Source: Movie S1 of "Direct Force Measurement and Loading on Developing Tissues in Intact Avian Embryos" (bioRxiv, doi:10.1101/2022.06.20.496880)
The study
The authors build a tissue force microscope, in which a thin vertical cantilever probe is inserted into a living early chicken embryo and imaged from below, to measure or apply small forces in the tissues of the forming body axis.

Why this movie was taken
It is a force measurement on the body axis. A GFP-expressing transgenic embryo (about stage HH11), cultured outside the egg at 37.5°C, is seen in dorsal view at its tail end, anterior to the left. A small piece of aluminium foil glued to the cantilever tip (spring constant 0.2 N/m) is inserted about 200 µm deep, across the path of the neural tube and notochord; it is the bright, narrow upright object near the centre. The far end of the cantilever is held in place, so foil position reports force. Single greyscale panel; GFP brightness on either side of the foil is used as a rough proxy for cell density. Time stamps hh:mm, 00:00 to 07:59. Scale bar 100 µm.

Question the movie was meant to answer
What happens to the foil and to the tissue on each side of it over several hours, and what does this say about force along the axis?

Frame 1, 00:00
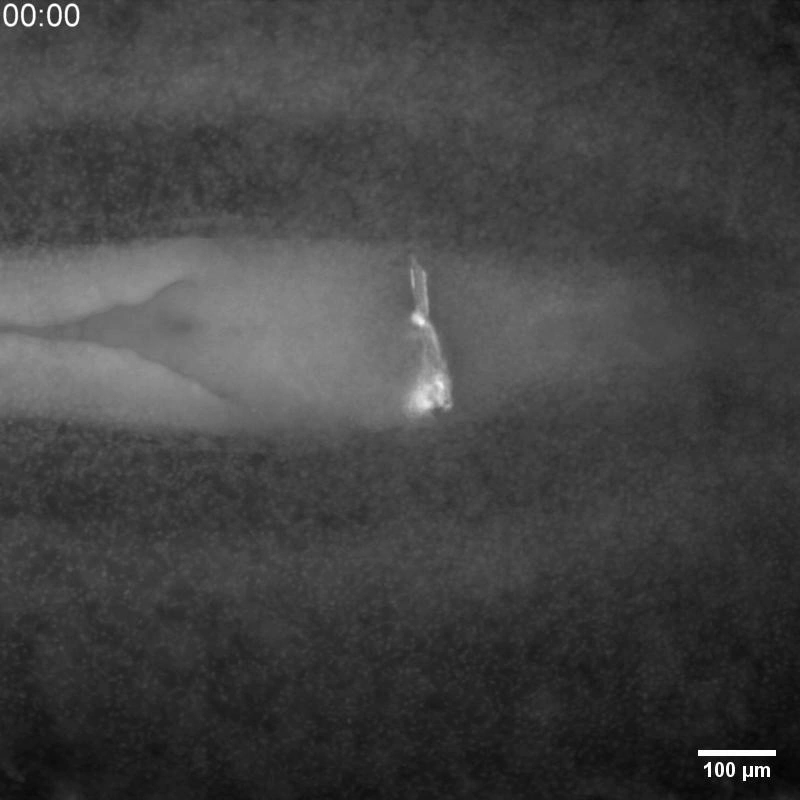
The chick embryo at about HH11 is building its trunk from the tail end. Progenitors around the node remnant and streak feed cells forward into the neural plate, notochord and presomitic mesoderm, while the progenitor zone retreats tailward. In other work on chick, this elongation is attributed to cell addition, medial convergence and expansion of the presomitic mesoderm, which squeezes the midline tissues and helps push them back.

Here the neural folds are raised and nearly meet anteriorly, but splay apart into the still-open posterior neural plate. The dark wedge between them is the groove, and its darker spot is probably a deeper pit. GFP is brightest in the folds and axial plate, where tissue is probably thicker or denser, and fades tailward into what is probably the progenitor and streak region. The flanking tissue is dimmer.

The foil stands roughly 300 µm behind the widening folds and spans most of the axial width, so it blocks the path of the elongating axis. Because the cantilever's far end is held, each micrometre of foil displacement corresponds to about 0.2 µN of net force. The axis just ahead of the foil is already somewhat brighter than behind it, but not sharply piled up against it. This is the baseline; one frame cannot reveal whether the foil is already loaded.

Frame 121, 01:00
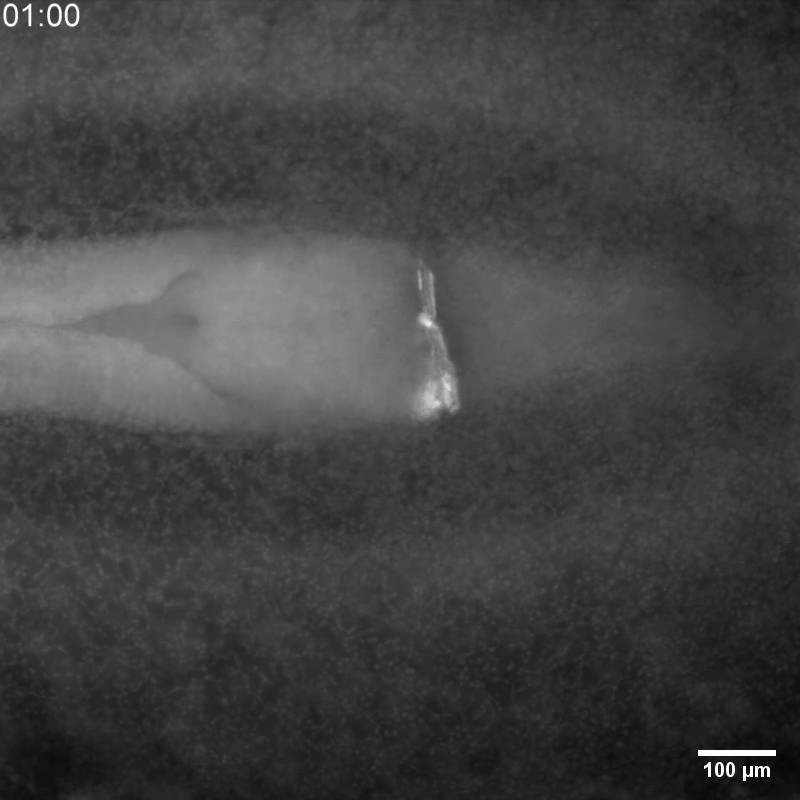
The elongating axis has begun to load the foil. The foil has been displaced tailward by about 9 µm, a net increase of nearly 2 µN. About 4 µm came in the first two minutes, when the axis on both sides and, less so, the flanks also shifted, so that part probably includes settling after insertion. The rest crept in slowly.

The neural plate and its pit travel tailward by about 10 µm, much as the foil does, so the plate is not yet shortened overall, although tissue close to the foil moves farther and closes on it. The flanks beside the plate slip about 8 µm headward, so the axis is sliding tailward past its neighbours. Behind the foil, nearby tissue moves about 10 µm and tissue farther back nearly 20 µm, so the progenitor region is stretching tailward. Push from ahead and pull from behind would both move the foil this way.

GFP in the plate rises by about a tenth relative to the flanks, while the tissue behind barely changes by that measure. Thickening, convergence or growth could contribute. The axis now steps down in width across the foil, and tissue right against its anterior face stays dimmer, perhaps from local damage or shadowing.

The neural folds have drawn closer anteriorly, so neurulation continues despite the block.

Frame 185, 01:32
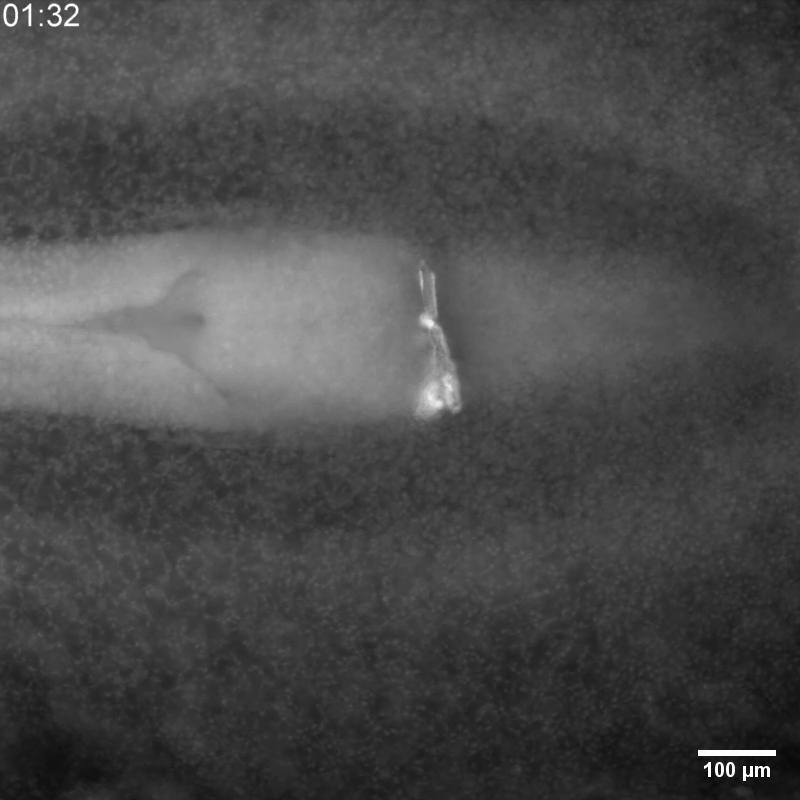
The axis keeps pressing on the foil, but more slowly. The foil creeps only another 2 µm tailward, adding roughly 0.4 µN of net force and bringing the net increase since the start to about 2.2 µN. It does so gradually, with no slip or jump, so the tissue is still holding against the probe.

The pit moves about 7 µm tailward and the plate tissue behind it about 5-6 µm, clearly more than the foil, so the stretch from pit to foil shortens by about 2%. Because the tissue itself travels with the pit, this is real movement toward the obstacle and not only a reshaping of the groove. It is too little to account for much of the brightening; thickening, convergence or cell addition probably contributes. The flanks and the tissue behind the foil also look brighter, so much of the rise is illumination, with a small extra gain in the plate.

Tissue behind the foil also keeps moving tailward faster than the foil, but it does not yet thin visibly, so posterior pull is not specifically supported here.

The folds have drawn slightly closer along the groove, so neural tube closure proceeds under load.

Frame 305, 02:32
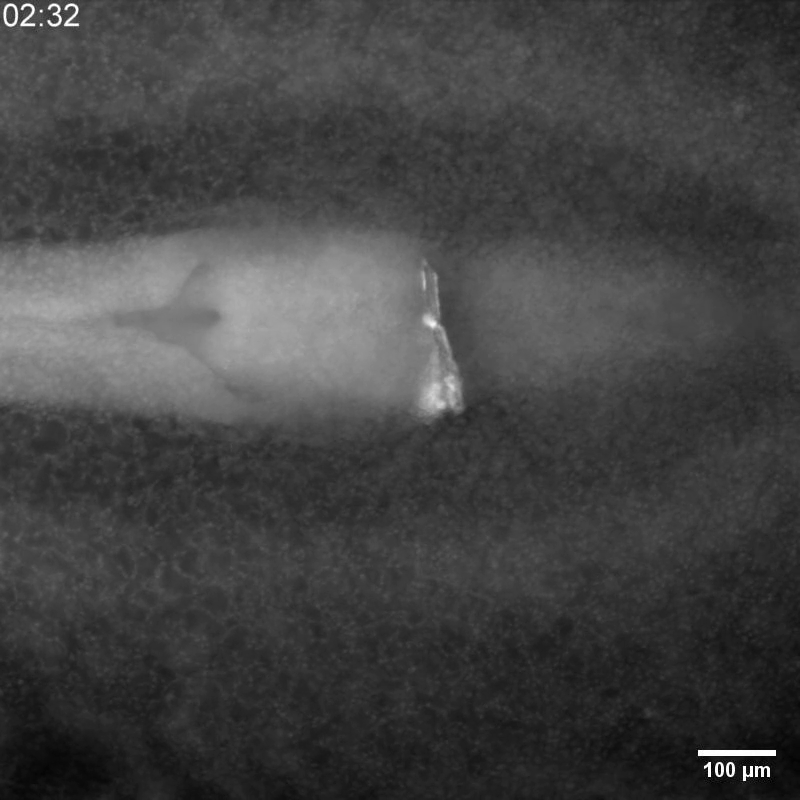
The axis ahead of the foil is still pressing tailward, but the foil itself has slowed further. It gains only about 3 µm, adding roughly 0.6 µN for a net rise near 3 µN since the start. Meanwhile the pit of the neural groove advances by nearly 20 µm, so the stretch from pit to foil shortens by about 6%.

The plate tissue itself travels about 15 µm, nearly as far as the pit, so most of this is real tissue flow and only a small part is reshaping of the folds. The plate moves almost as a block, so the shortening falls mainly in the last stretch before the foil, where tissue must be compressing, thickening or turning aside. The folds meet farther tailward, leaving a shorter open wedge, and the axis beside it is slightly narrower, so closure and convergence continue under load.

GFP ahead of the foil rises relative to both the flanks and the tissue behind, which supports crowding or thickening of the plate. Directly behind the foil a dim gap begins to deepen, as the progenitor region moves about 12-20 µm tailward, several times as far as the foil. Cells are leaving there and are not being replaced from ahead. The slowing foil probably means force is approaching balance with cantilever resistance, or the tissue is yielding.

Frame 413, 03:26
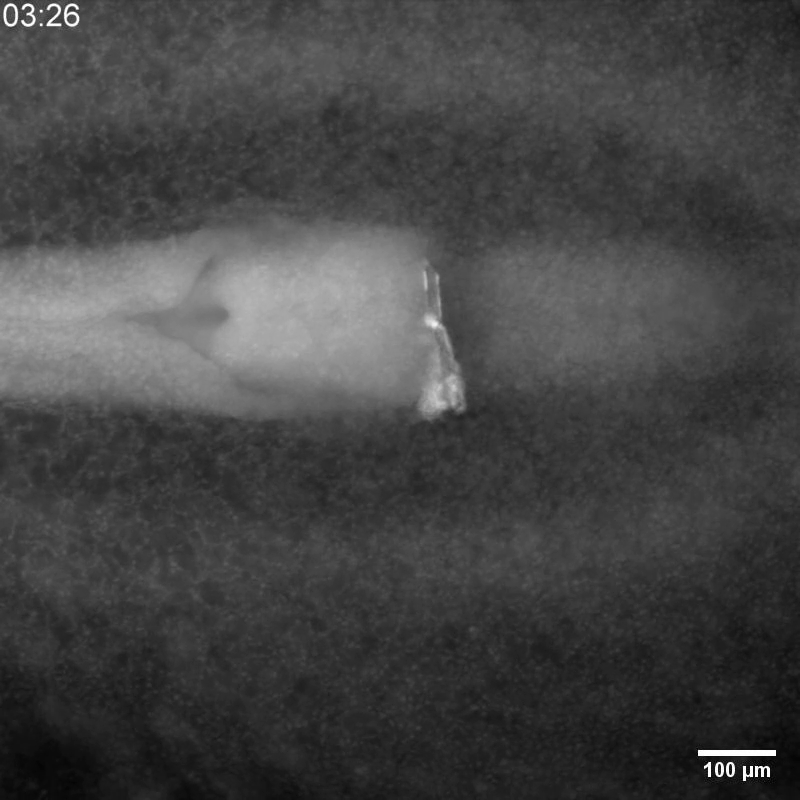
The axis is still converging and pressing tailward, but the foil barely yields. It creeps about 2 µm without a jump, adding roughly 0.4 µN for a net rise of about 3.2 µN since the start. The pit advances about 11 µm and the plate tissue almost as much, so the plate between pit and foil shortens by another 4% or so, continuing the earlier trend.

Where the folds are meeting, the axis narrows by roughly 5-8% and closure moves tailward. Just ahead of the foil, by contrast, the axis hardly narrows; its margin becomes better defined and seems to spread slightly beyond one end of the foil. Lengthwise shortening without matching convergence is what tissue compressed against a wall should do.

GFP there is brighter relative to the flanks, consistent with modest thickening or crowding. Behind the foil the dim gap now clearly deepens and lengthens to about 35 µm, as the progenitor region keeps moving tailward some 10 µm while the foil gains only 2. The retreating tissue does not carry the foil along at its own speed, so the gap looks more like interrupted supply than a strong pull. Tissue ahead is probably deforming or slipping around the foil, which would limit the force build-up.

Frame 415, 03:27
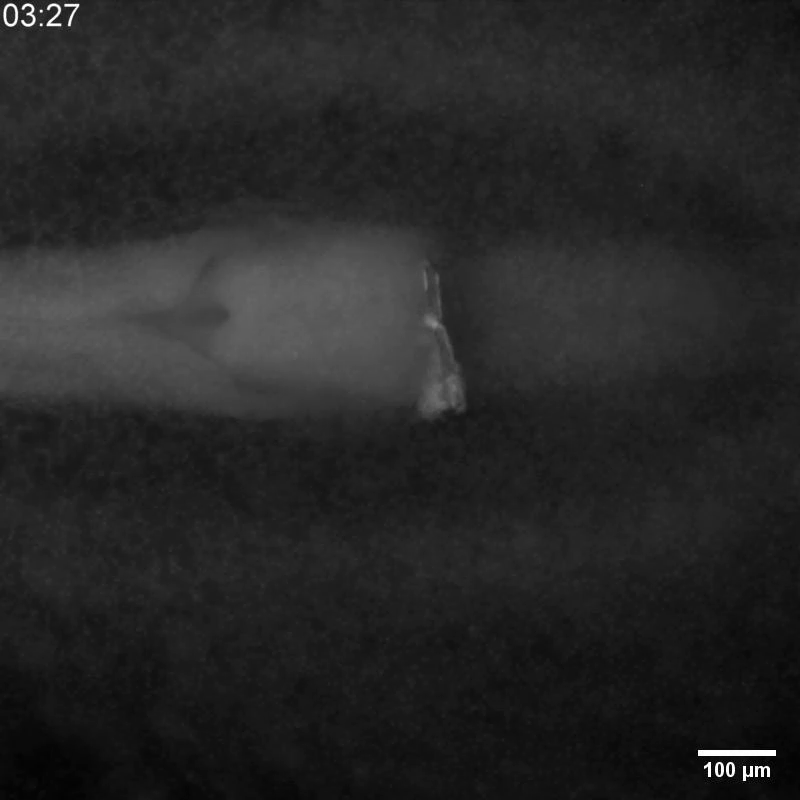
The embryo did not visibly change in this minute: the neural folds, the pit of the groove and the margins of the axis hold their positions, and the foil has not moved measurably. The net force therefore stays at about 3.2 µN above the start, with no slip, tear or sudden release of the tissue pressing on the probe.

GFP drops by nearly half, but it does so at once and by the same fraction in the axis, the flanks and the tissue behind the foil, and the foil, which carries no GFP, dims equally. Cells cannot thin out or lose GFP everywhere within a minute, so this is a change in illumination or exposure, not in cell density. The axis ahead of the foil keeps exactly its earlier brightness relative to the axis behind it, so the density difference across the foil persists.

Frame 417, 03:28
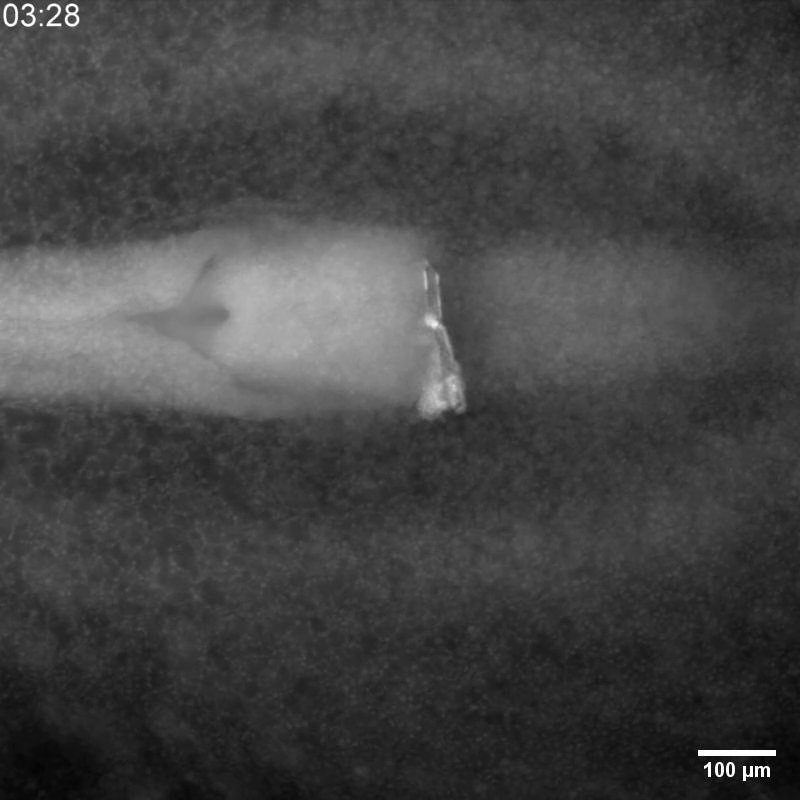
The embryo again holds its shape over this minute. The neural folds, the pit of the groove and the axis margins stay in place, and the foil does not move measurably, so the net force remains about 3.2 µN above the start. The tissue ahead neither slips past the probe nor relaxes away from it.

GFP nearly doubles at once in the axis, the flanks and the tissue behind the foil, and the foil brightens with them by the same factor. This returns everything to its level before the dip, which confirms that the dimming was a brief lapse in illumination or exposure, with no loss of cells or GFP. Contrast across the foil is the safer measure of density.

That contrast is intact, with the plate ahead still clearly brighter than the axis behind. This fits tissue remaining thicker or more crowded on the loaded side.

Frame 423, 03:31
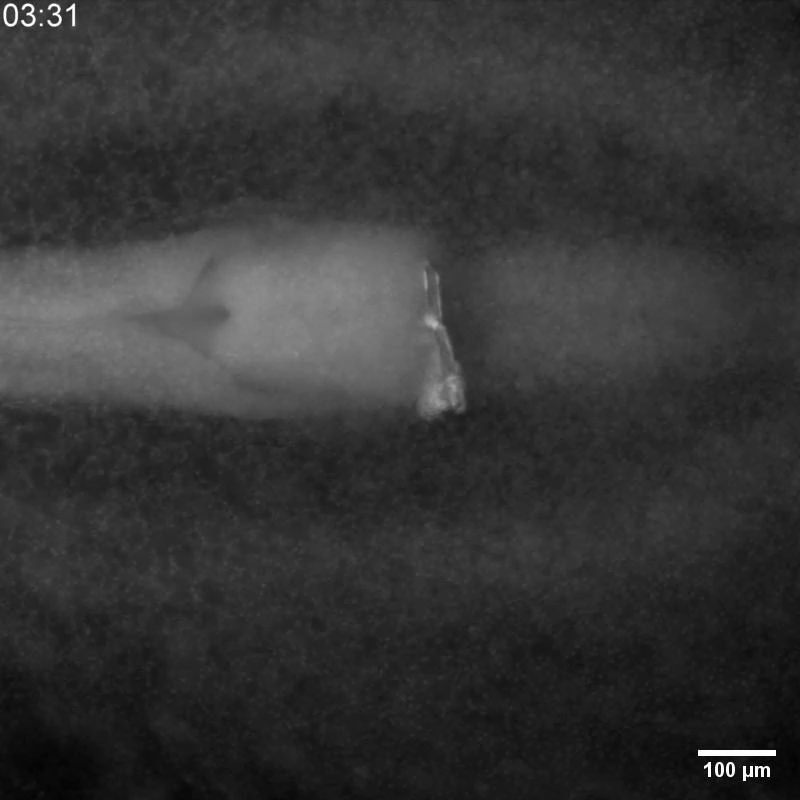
The embryo made no visible progress in these three minutes, and its tissues remain in a steady standoff with the foil. The folds, pit and axis margins hold their positions, and the foil does not move measurably, so net force stays at about 3.2 µN above the start. At the previous hour's pace the pit would advance less than 1 µm and the foil far less, so this stillness does not show that elongation or closure has stopped. It does rule out a sudden slip or tear.

GFP drops by about a quarter within a single minute, by the same fraction in the axis, the flanks, the tissue behind the foil and the foil itself, so this is another lapse in illumination or exposure, with no sign of cell loss. Because the lapse recurs, absolute brightness is a poor guide to density here. The plate ahead remains brighter than the axis behind by an unchanged ratio, still consistent with thicker or more crowded tissue on the loaded side.

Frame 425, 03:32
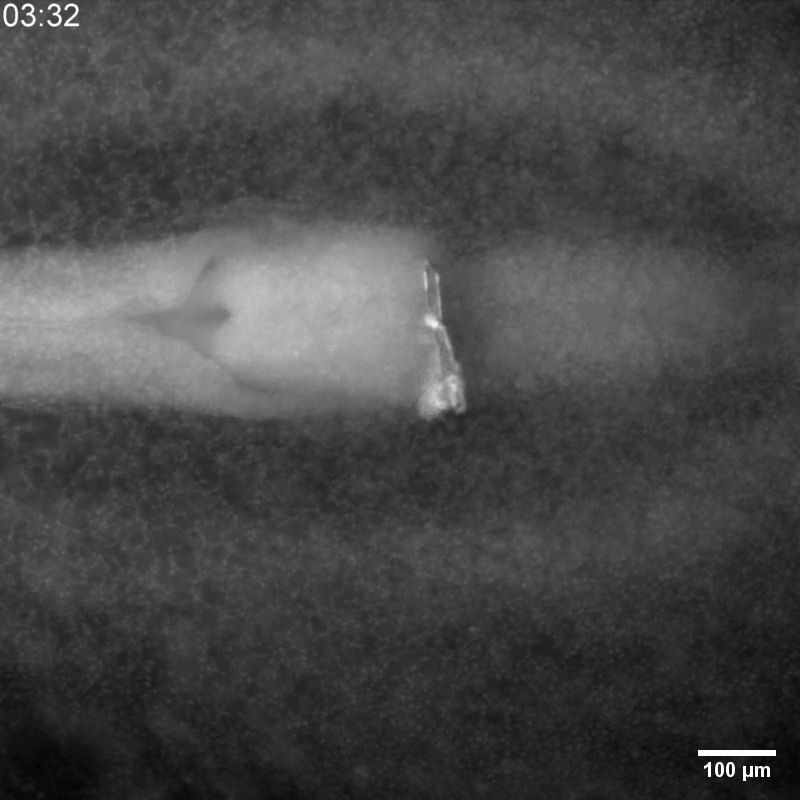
The embryo did not visibly change in this minute, and the axis stays in its standoff with the foil. The neural folds, the pit and the axis margins hold their positions, and the foil does not move measurably, so the net force remains about 3-3.5 µN above the start, with no slip or release. A minute is too short to show elongation or closure at the earlier pace.

GFP recovers at once in the axis, the flanks and the tissue behind the foil, so the second dimming was also a brief lapse in illumination or exposure, and cells were neither lost nor gained. The plate ahead of the foil stays clearly brighter than the axis behind through both lapses. That persistent difference is still consistent with thicker or more crowded tissue on the loaded side, though it does not show that crowding is increasing.

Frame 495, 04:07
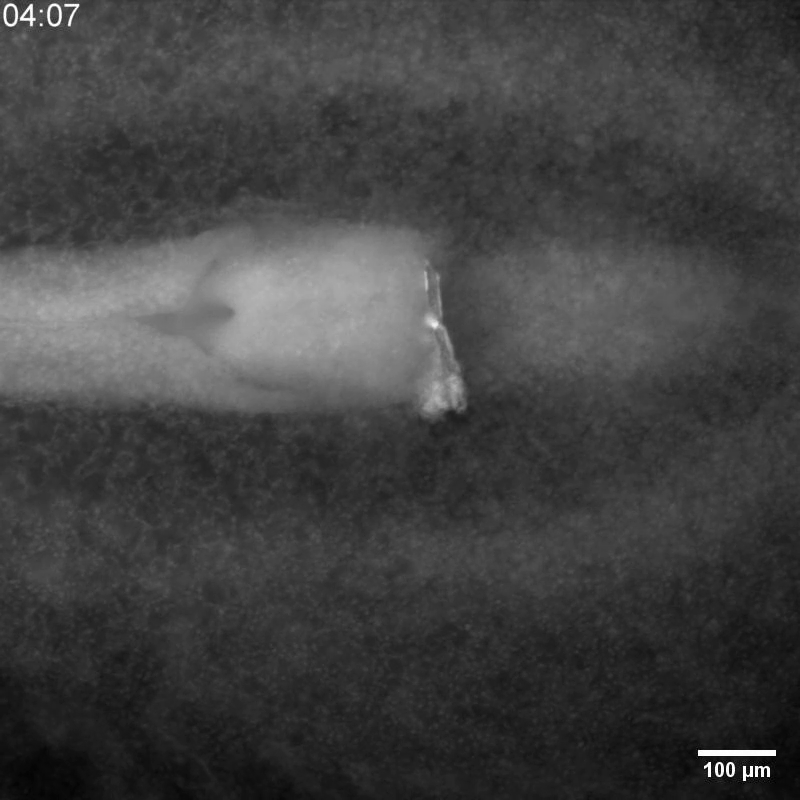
The axis keeps converging and closing while the foil stays almost stalled. The foil moves less than 1 µm tailward, so net force reaches about 3.4 µN above the start, without a slip or jump. The pit creeps gradually tailward by about 6 µm and the plate tissue by about 4 µm, so the plate between pit and foil shortens by roughly another 2%.

The folds have met farther tailward by some 10-15 µm at the narrow end of the groove, faster than the pit advances, so the open wedge shortens mainly by zipping from its anterior end. The flare of the folds also draws in slightly on one side. Pit movement therefore mostly follows the tissue, with a smaller share from fold closure.

Behind the foil the dim gap lengthens to nearly 50 µm and darkens further against the tissue behind it. Cells there continue tailward past a stationary foil, and few or none arrive from ahead to fill the space. The plate dims slightly, but so do the flanks and the tissue behind, so this is illumination and nothing here shows further crowding. One corner of the plate brightens just beyond the foil's free end. Tissue is probably yielding, rearranging or beginning to turn around the foil about as fast as it arrives, which would keep force near a plateau.

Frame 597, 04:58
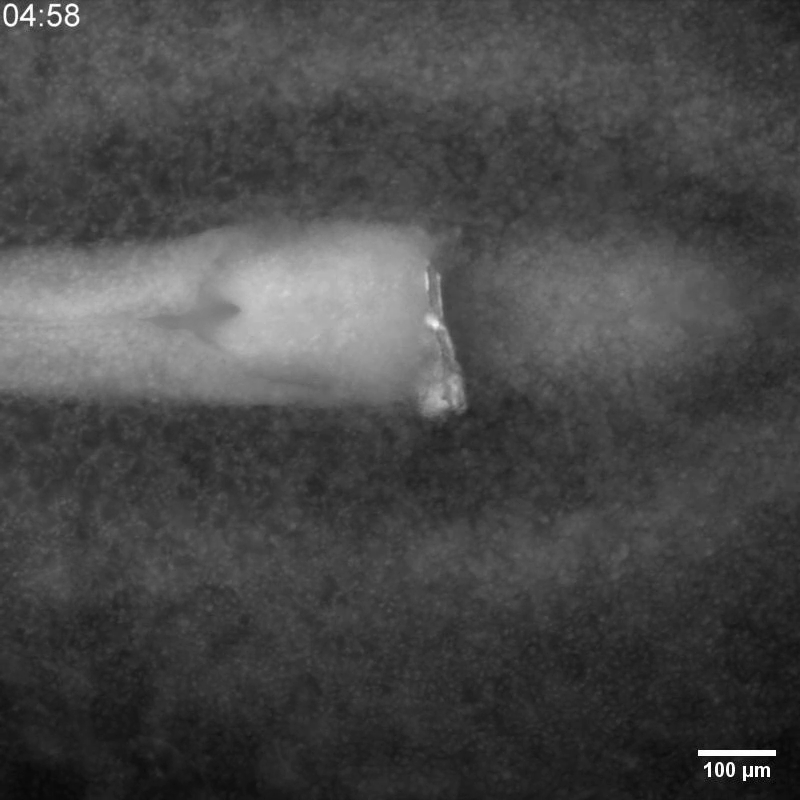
The axis is still closing and converging against a foil that has practically stopped. The foil moves no more than about 1 µm, so net force is now about 3.5 µN, with no sudden release. The pit creeps another 7 µm tailward and the plate tissue about 6 µm, shortening the plate between pit and foil by about 2-3%.

The folds meet roughly 10 µm farther tailward, and the crease beside one fold extends toward the foil, so folding is spreading into the compressed plate. One margin of the axis draws in by nearly 10 µm, while near the other end of the foil the plate stays broad and bulges slightly past the edge. Tissue is probably beginning to escape around the foil there, which would help cap the force.

GFP rises by about a tenth in the plate, but equally in the flanks and behind the foil, so this is illumination and gives no evidence of further crowding. The dim gap behind the foil lengthens by another 10 µm, to nearly 60 µm, as the progenitor region keeps moving tailward by 5-9 µm. The foil does not follow it, so an added pull from behind remains unsupported.

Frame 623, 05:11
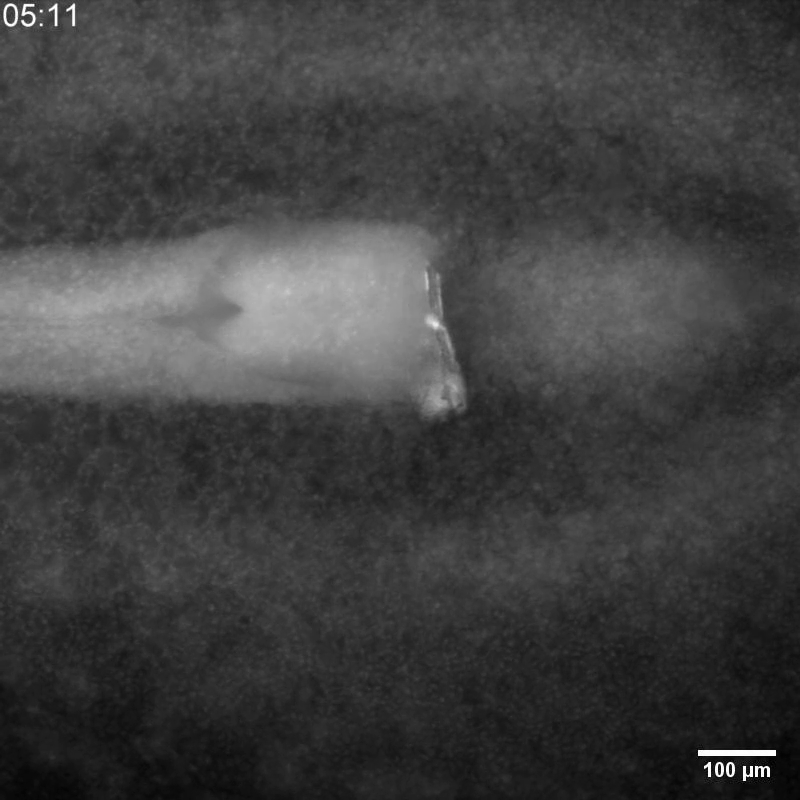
The axis continues its slow convergence against a stalled foil, with little change in 13 minutes. The foil does not move measurably, so net force stays near 3.6 µN above the start, with no slip or release. The pit creeps perhaps 2 µm tailward, about what its earlier pace predicts, and one margin of the axis draws in by a few micrometres. These shifts are near the limit of reading, but they fit continued convergence and at most about 1% further shortening of the plate between pit and foil.

GFP ends about a tenth lower in the plate, in the tissue behind the foil and in the flanks alike. With no matching spread or escape of tissue, this is a change in illumination, not thinning. The plate remains clearly brighter than the axis behind by an unchanged ratio, so the lasting contrast, rather than further crowding, is what is supported. The bulge past the foil's edge grows little, if at all.

